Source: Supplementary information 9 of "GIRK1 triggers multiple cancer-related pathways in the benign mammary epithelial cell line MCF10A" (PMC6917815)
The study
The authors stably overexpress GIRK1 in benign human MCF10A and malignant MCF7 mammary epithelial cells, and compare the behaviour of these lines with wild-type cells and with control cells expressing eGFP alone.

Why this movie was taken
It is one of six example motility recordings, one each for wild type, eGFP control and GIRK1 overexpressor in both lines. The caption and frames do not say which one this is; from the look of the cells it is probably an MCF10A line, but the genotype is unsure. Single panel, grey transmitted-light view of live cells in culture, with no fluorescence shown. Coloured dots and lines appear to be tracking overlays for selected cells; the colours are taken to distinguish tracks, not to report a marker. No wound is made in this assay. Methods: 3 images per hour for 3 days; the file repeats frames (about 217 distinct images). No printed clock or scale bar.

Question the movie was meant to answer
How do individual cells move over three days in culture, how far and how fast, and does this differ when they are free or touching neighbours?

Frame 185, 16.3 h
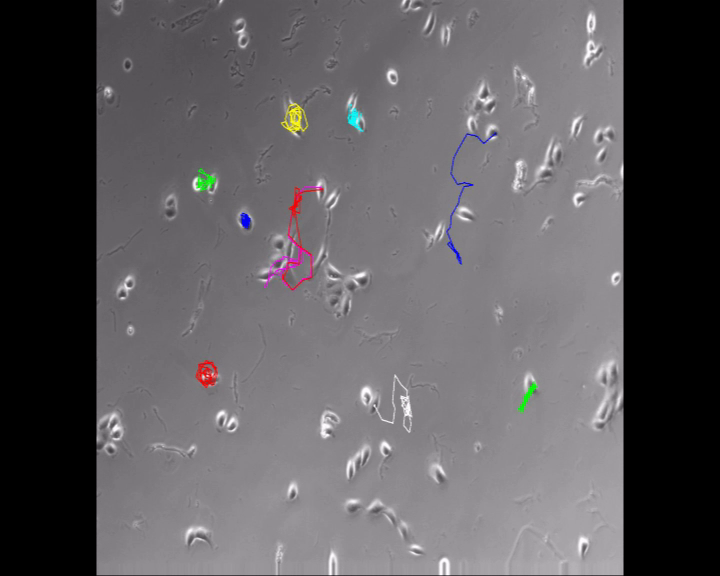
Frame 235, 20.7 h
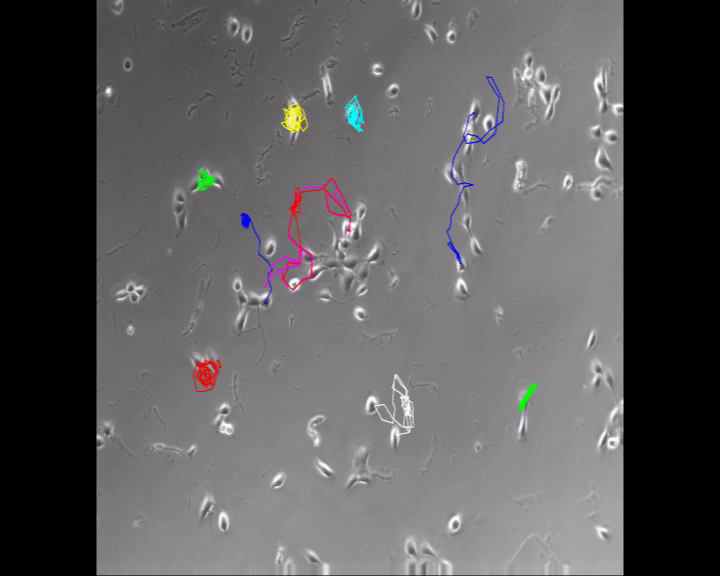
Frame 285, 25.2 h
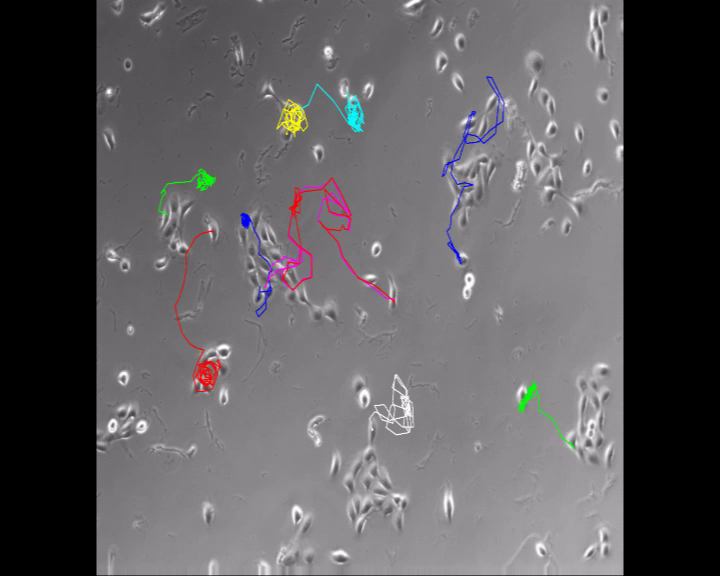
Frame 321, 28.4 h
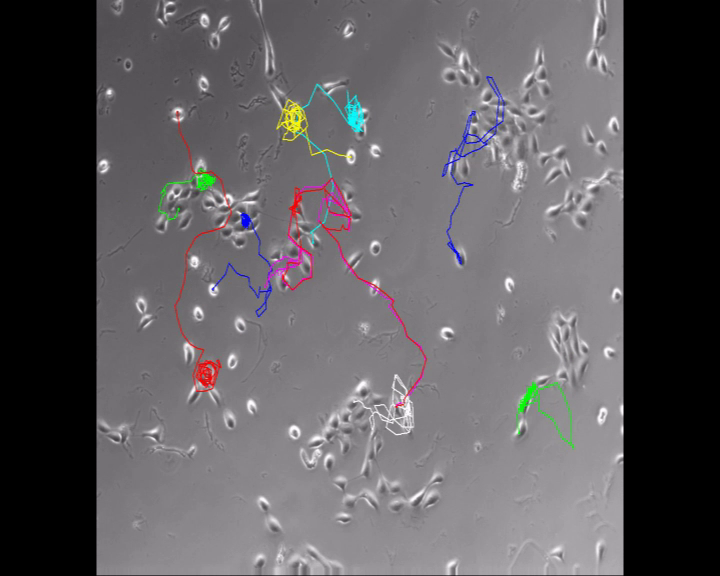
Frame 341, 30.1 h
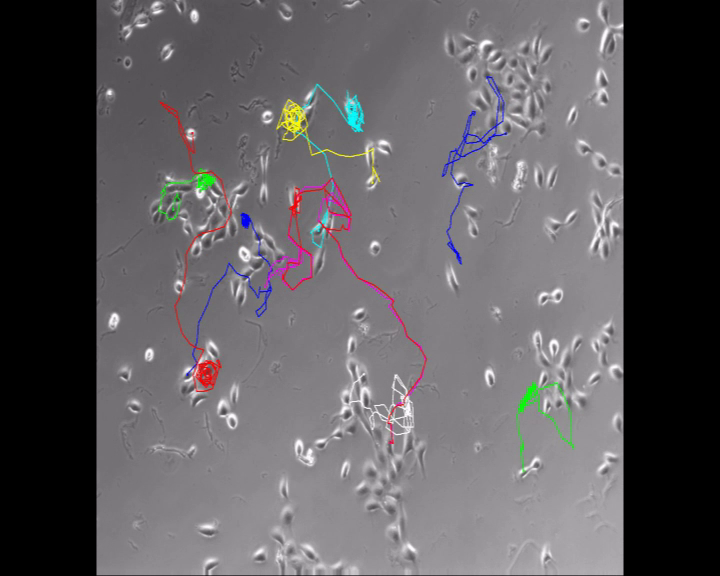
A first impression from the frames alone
Lone cells repeatedly reuse routes laid by other cells hours earlier, in both directions. Seen: the former coiler retraces its own exit strip. Untracked lone cells follow its route and the shed central cell's route. Both top-centre cells and later the former coiler enter the old loop and start patch of the twice-tracked cell. Several reuses occur with no cell in contact, and some run in reverse. Established: epithelial cells can leave matrix footprints that bias their own later movement. Inference: here the footprints may act as a shared, undirected path network whose use outlasts the cell that laid it by hours. Other cells ignore old routes, and nearby clusters could attract cells independently, so the effect needs statistics.

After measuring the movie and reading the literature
Lone cells re-use ground crossed hours before
Single breast cells crossing open plastic prefer ground that was occupied hours before, partly by other cells, probably because earlier cells left an adhesive trace, although a fixed patchiness of the plastic is not excluded.

Epithelial cells on plastic can leave material behind. The first reader saw lone cells entering routes others had taken hours earlier, sometimes backwards, and asked whether this beats chance. What cannot be tested here comes first: nothing in these movies stains a deposit or removes the cells, so the cause stays inferred.

Re-use of visited ground does beat chance. The movie has 217 distinct images, one per 20 minutes, without drift. For each step of a lone cell I asked whether it landed on ground occupied 2-24 h earlier more often than the same step turned to other angles. It did in about 463 of 640 steps (72%), against 60% expected: log-odds 1.52 +/- 0.19 after allowing for turning habit, nearest neighbour and own path. Mirrored histories gave about zero and planted biases were recovered.

Much of this is loyalty to the cell's own ground, or visits whose owner is unknown. When the visitor had to be another cell, about 150 of 443 landings qualified (34%) against 27%, log-odds 0.55 +/- 0.19. Swapped identities were not checked by hand and could inflate even this.

Lone steps also lie along the axis of other cells' older steps within one cell width (0.17 +/- 0.05), over a background of about 0.04, with no preference for the original direction. One route was measured: the former coiler's strip was empty from -25 to +15 px for 18 h, then held 27, 50 and 84 detections in successive 4 h windows; its flanks had filled by the last. These counts include cells in groups.

The any-visitor bias repeats in 2 of 2 other motility movies. The strictly-other part is firm in neither (0.66 +/- 0.31, 0.37 +/- 0.29), axis alignment in neither, and one shows weak directed order instead. Genotypes are unlabelled, so no link to GIRK1 is drawn.

A footprint is the best explanation (about 0.65). Fixed patchiness of the plastic is the serious rival. Attraction to the nearest cell is not supported. 'Network' goes beyond the data.

The source paper does not treat this; Fig 4 moves all tracks to one origin, and Figs 6 and 7 were read only as legends. The kind of effect is known: footprints guide MDCK, Caco2 and RPE1 cells and serve a second batch (PMC8257581), and MCF10CA followers use hyaluronan and vesicle trails (PMC9091308). What remains new is a modest measurement of delayed re-use by lone mammary cells on plain plastic, and a reminder that motility coefficients depend on where cells have already been.

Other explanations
1. Fixed good and bad patches of plastic. FOR: visible debris, little decay with lag, would give undirected re-use. AGAINST (weak): alignment fades within about 20 px; the one measured strip was almost unused before the first crossing. Not separable in these movies. About 0.20.
2. Same cell returning under a broken or swapped track label. FOR: the effect falls from 1.52 to 0.55 under the strict definition; own-path bias is strong; a swap after contact would pass the strict filter. AGAINST: strict term 2.9 SE from zero. It certainly inflates the size; as the whole of the other-cell effect about 0.10.
3. Attraction to nearby cells or groups. AGAINST: neighbour term absent or opposite. Longer-range signals not modelled. About 0.03.
4. Overlay lines, debris or image-edge streaks taken as cells. FOR: one of 16 example pairs lay on the streaked bottom edge. AGAINST: wider overlay exclusion and a higher brightness cut leave 1.53-1.54; the other examples show real cells. About 0.02.

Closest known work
Nearest, PMC8257581 (passages opened), Nat Commun 2021: MDCK, Caco2 and RPE1 cells leave long-lived footprints that draw them back, and ground conditioned by one batch makes a NEW batch move more persistently. Same: long-lived, shared between cells. Differs: mainly micropatterns and fully conditioned ground; in the passages read, no individual routes re-used among freely growing cells.
PMC9091308 (passages opened), Front Oncol 2022: MCF10CA cells leave hyaluronan- and vesicle-rich trails used by followers; coordination is higher than in MCF10A and falls with hyaluronidase. Differs: compares simultaneous directions; not re-use hours later.
PMC10431708 (abstract only): fibroblast tracks guide cancer cells.
PMC3341393 (abstract only): normal keratinocytes and other lines deposit laminin-332 on plates.
Left as new: a step-choice measurement of delayed re-use by lone mammary cells on plain culture plastic.

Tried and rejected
A first run without overlay and debris guards gave 1.22 +/- 0.12; its mirrored controls strayed up to 0.22 +/- 0.11 (main) and -0.29 +/- 0.13 (other10), about 2 SE, so single 2 SE results are not trusted. Directed following: zero polar order overall in the main movie; 0.13 +/- 0.06 at 6-12 px for lone-lone pairs, and in other1 0.12 +/- 0.06 (0.22 +/- 0.11 lone-lone) within 6 px, left open. Decay with age: none before 12 h; lower at 12-24 h in main and other1 (0.38 +/- 0.26, not significant), not in other10. In other1 the effect also weakens at wider radius (0.44 +/- 0.24) and stricter isolation (0.81 +/- 0.54). Separating footprint from fixed plastic by future visits: dropped, since both predict the same. Not run: hand check of identity swaps; strict test by lag; a count of reverse passages. In several example pairs the earlier visitor was in a group, not alone. Genotype comparison impossible, files unlabelled.

